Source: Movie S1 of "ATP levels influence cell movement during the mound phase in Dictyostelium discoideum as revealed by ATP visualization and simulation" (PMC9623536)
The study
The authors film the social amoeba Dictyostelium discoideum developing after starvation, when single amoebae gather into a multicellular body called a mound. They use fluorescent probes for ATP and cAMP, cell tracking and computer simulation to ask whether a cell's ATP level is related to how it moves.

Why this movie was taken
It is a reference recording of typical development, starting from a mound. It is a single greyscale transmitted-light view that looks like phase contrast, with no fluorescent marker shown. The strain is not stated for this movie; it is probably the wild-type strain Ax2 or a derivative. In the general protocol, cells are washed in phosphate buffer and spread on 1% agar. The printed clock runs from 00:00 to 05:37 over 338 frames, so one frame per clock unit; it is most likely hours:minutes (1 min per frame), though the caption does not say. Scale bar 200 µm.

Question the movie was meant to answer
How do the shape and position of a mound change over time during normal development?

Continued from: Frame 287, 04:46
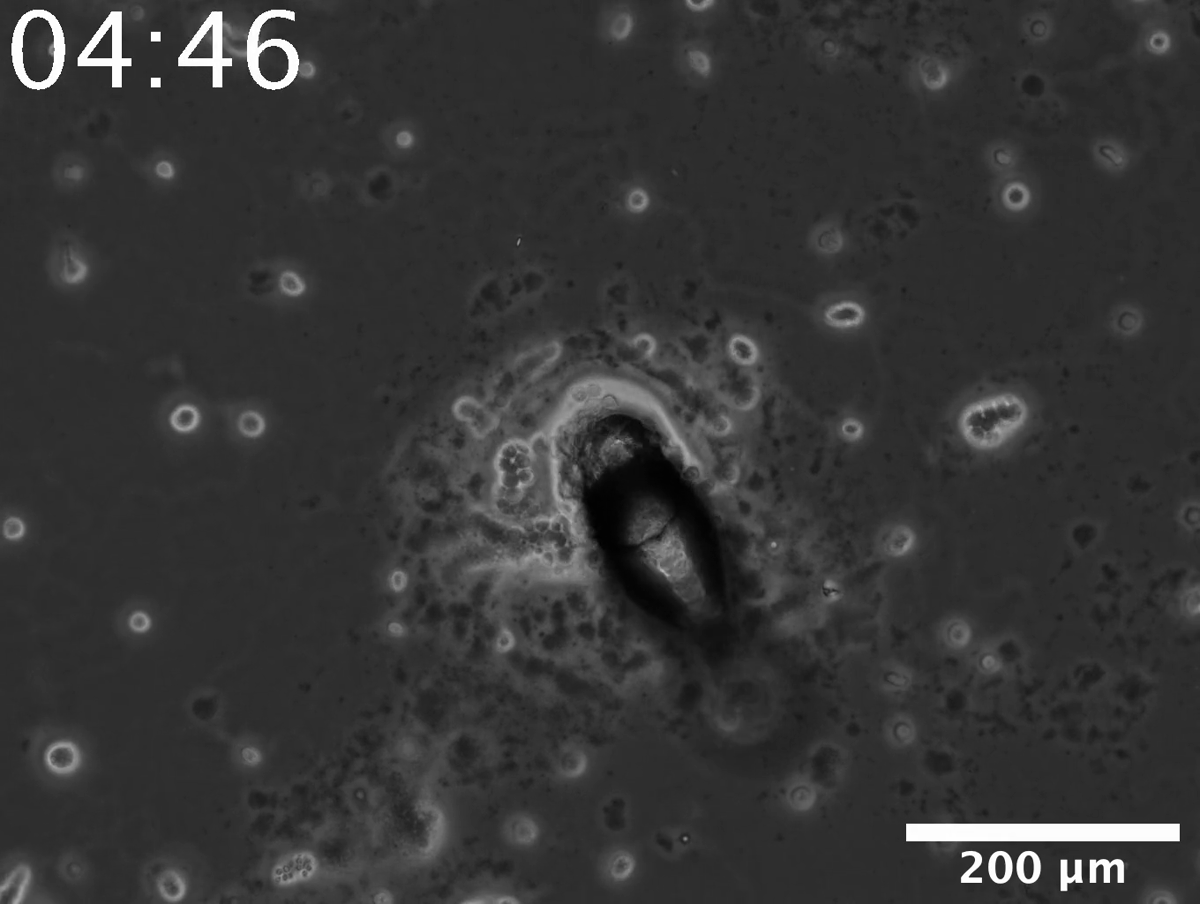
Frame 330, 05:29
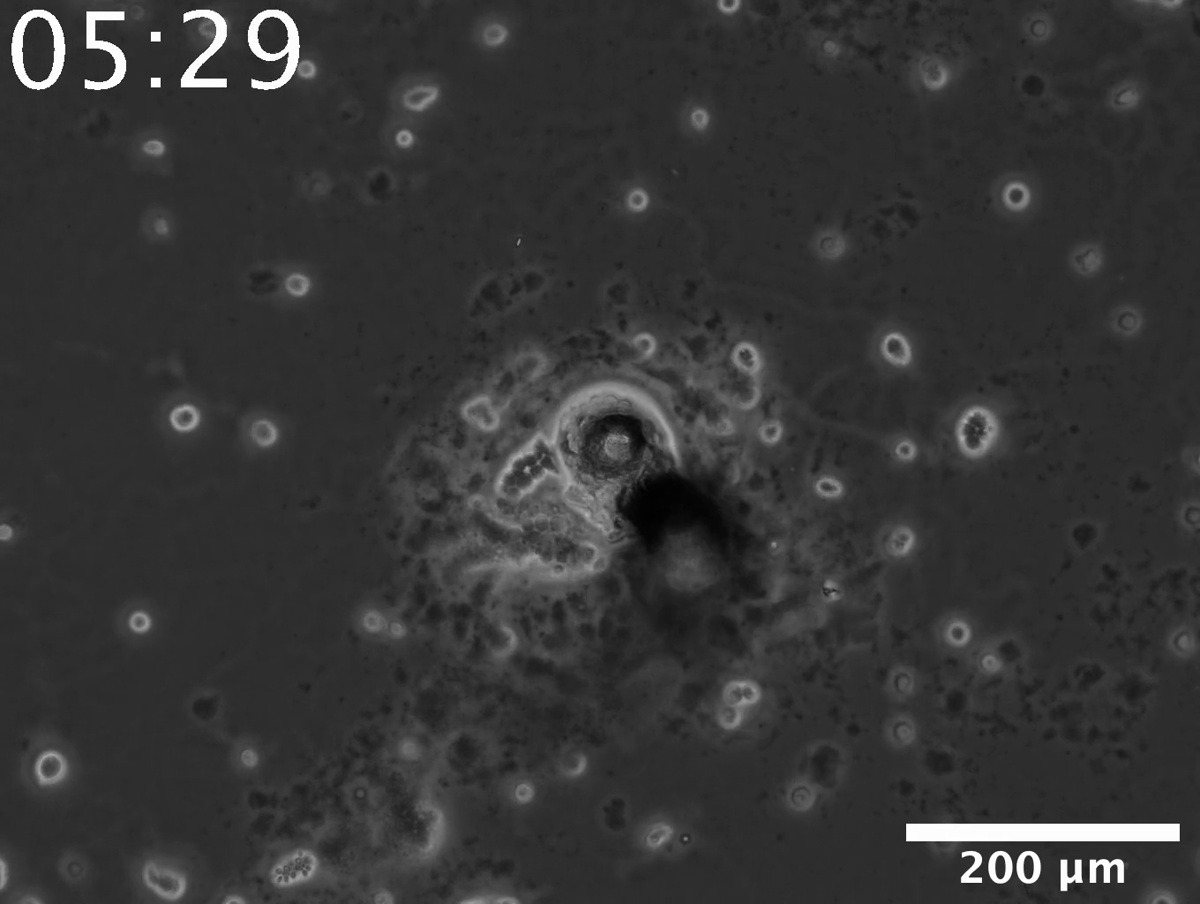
The finger has lengthened, pulled most of its mass off the mound site and reared up again. Its raised front comes down by 05:08, when the tip is sharper and the body about 270 µm long. The tip then swings roughly 60 µm sideways by 05:15 while the rear stays put. By 05:29 only a short, blurred stub shows beside a dark foot, so the body is probably standing up out of focus rather than having shrunk. Cells probably bend it by pushing unevenly around a flexible, adhesive body. Such swaying fits an exploring slug as well as a finger preparing to culminate; no stalk is visible.

The thin trailing patch noted at 04:46 turns out to be material left behind. As the rear narrows to a neck and pulls away, it rounds into a ringed mass about 65 µm across, probably cells with some sheath, beside loose cell clumps. Thus not every cell follows the tip, though ATP or cAMP differences cannot be read here.

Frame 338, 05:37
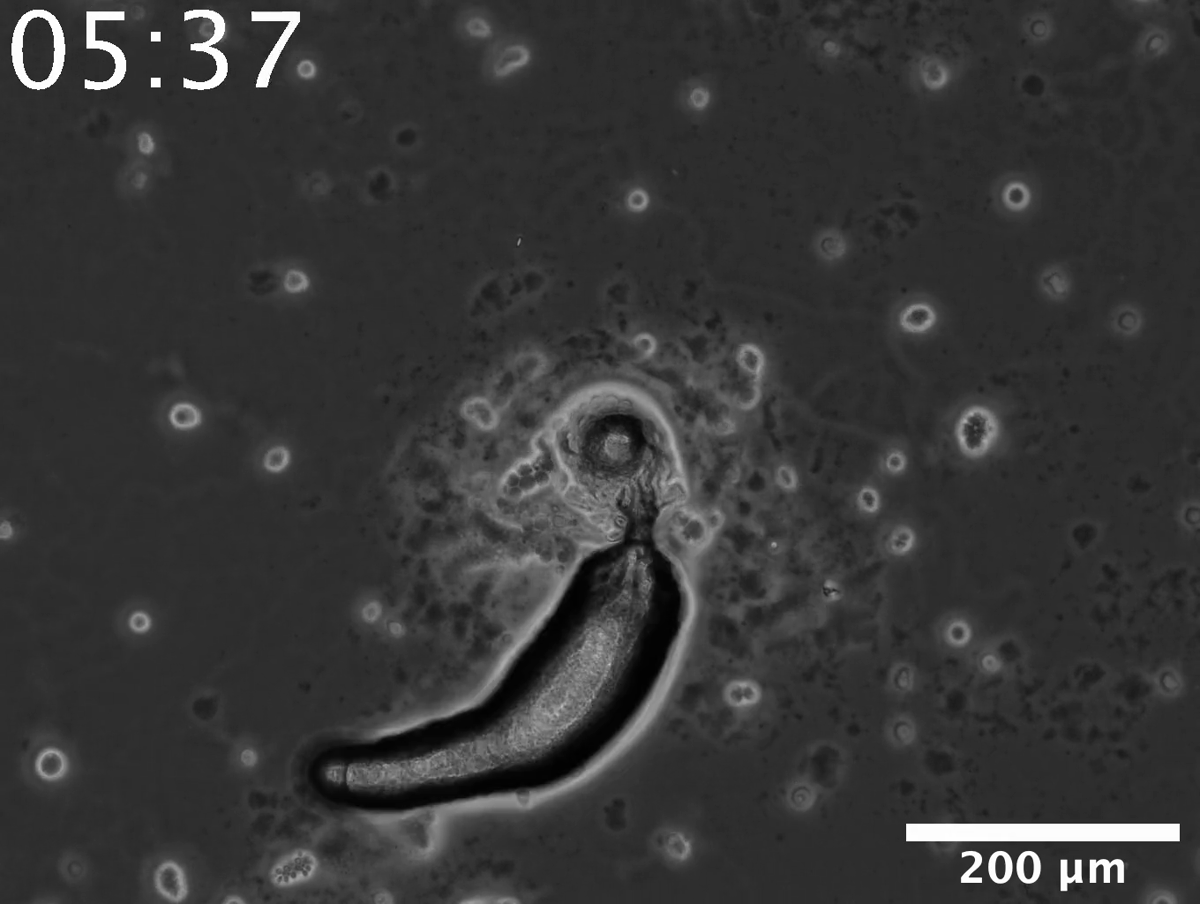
The finger topples onto the agar, and its posture now favours a migrating slug over immediate culmination. It stands most upright at about 05:30, leans over by 05:33 with its front still blurred, and lies sharp along its length by 05:35. It reappears within minutes at roughly 330 µm long, too fast for growth, confirming that the stub at 05:29 was an upright body. Uneven cell pushing probably started the lean; gravity and the agar's fluid film may have finished it, consistent with the quick landing.

Lying flat, the slug shows a narrow front about 45 µm wide and a broader, finely cellular body, the usual shape of a prestalk tip leading prespore cells, though no marker confirms this here. Its rear withdraws by very roughly 35 µm, stretching a pleated neck, probably sheath and trailing cells, that still ties it to the unmoved ringed mass. Some scattered amoebae keep crawling without joining. No stalk is visible as the recording ends, so its final fate remains open.

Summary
Starved Dictyostelium amoebae act together by signalling, adhering and crawling. In other work, cAMP waves guide aggregation and the mound, though their role in slugs is disputed (PMC6478855, PMC6345914), and actomyosin, powered by ATP, moves the cells; neither signal is visible here. Clock values are probably hours:minutes.

The mound rotated counterclockwise from 00:00 until at least 03:22, roughly four turns of its outer ring, while amoebae kept joining. Rotation was fastest around 00:55-01:15, at about 11-14° per minute, and had slowed to about 3° by 03:22. Its cells became ordered into rings by 00:55, and its base spread from about 210 by 180 µm to about 245 µm across by 01:35-01:54. A sharply bounded central domain, turning more slowly than the ring around it, formed by 01:54 and condensed behind a dark border by 02:42, probably an early tip seen end-on. The base then contracted to about 170 µm by 03:42 as cells probably moved upward, while recruitment and circulation dwindled. The tip leaned, and by 04:15 it projected past the base. The finger lengthened, reared up by 05:29, and toppled by 05:35. It ended as a slug-like body roughly 330 µm long, still tied to material left at the mound site.

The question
The movie answers this clearly for outline and position in one mound, but only partly for three-dimensional shape. The mound spreads and becomes ringed (00:00-01:54), gains a central domain (01:54-03:22), shrinks at its base while probably growing taller (02:19-03:42), then becomes a finger (04:15) and a slug-like body (05:35-05:37). Its centre wanders within about 40 µm until 03:42; real displacement starts when the finger extends, and by 05:37 the tip lies roughly 320 µm from the old centre. Rotation of the cell texture is visible, but height and individual cell paths remain inferred, and one mound cannot show what is typical. The final fate is not shown, and ATP cannot be read.

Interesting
1. The central domain appears at 01:54, over two clock hours before a tip visibly projects (04:15), and turns at about 3-4° per minute while the ring around it turns at 6-9°. It may be prestalk cells sorting, or simply a thickness boundary within the vortex. I am confident about the domain and the shear, unsure of its identity. Imaging ecmA and pspA reporters with side views or confocal stacks would distinguish these.

2. The mound spreads before it contracts (00:37-03:42), and its rotation is fastest during the spreading and slows during the contraction. Circulating cells may first flatten the dome, then adhesion and myosin II tension may pull it upward. Both changes are clear, their link is not. Volume measurements and myosin II-null or adhesion-mutant mounds would test it.

3. Some cells are left out: rounded cells stay at the foot, stragglers clump elsewhere, and a ringed mass remains behind the slug. They may respond poorly to cAMP, adhere weakly, or be trapped in sheath. The exclusion is clear, the reason is a guess. ATP and cAMP probes, a viability dye, sheath staining and re-mixing recovered cells with fresh aggregating cells could separate these causes.

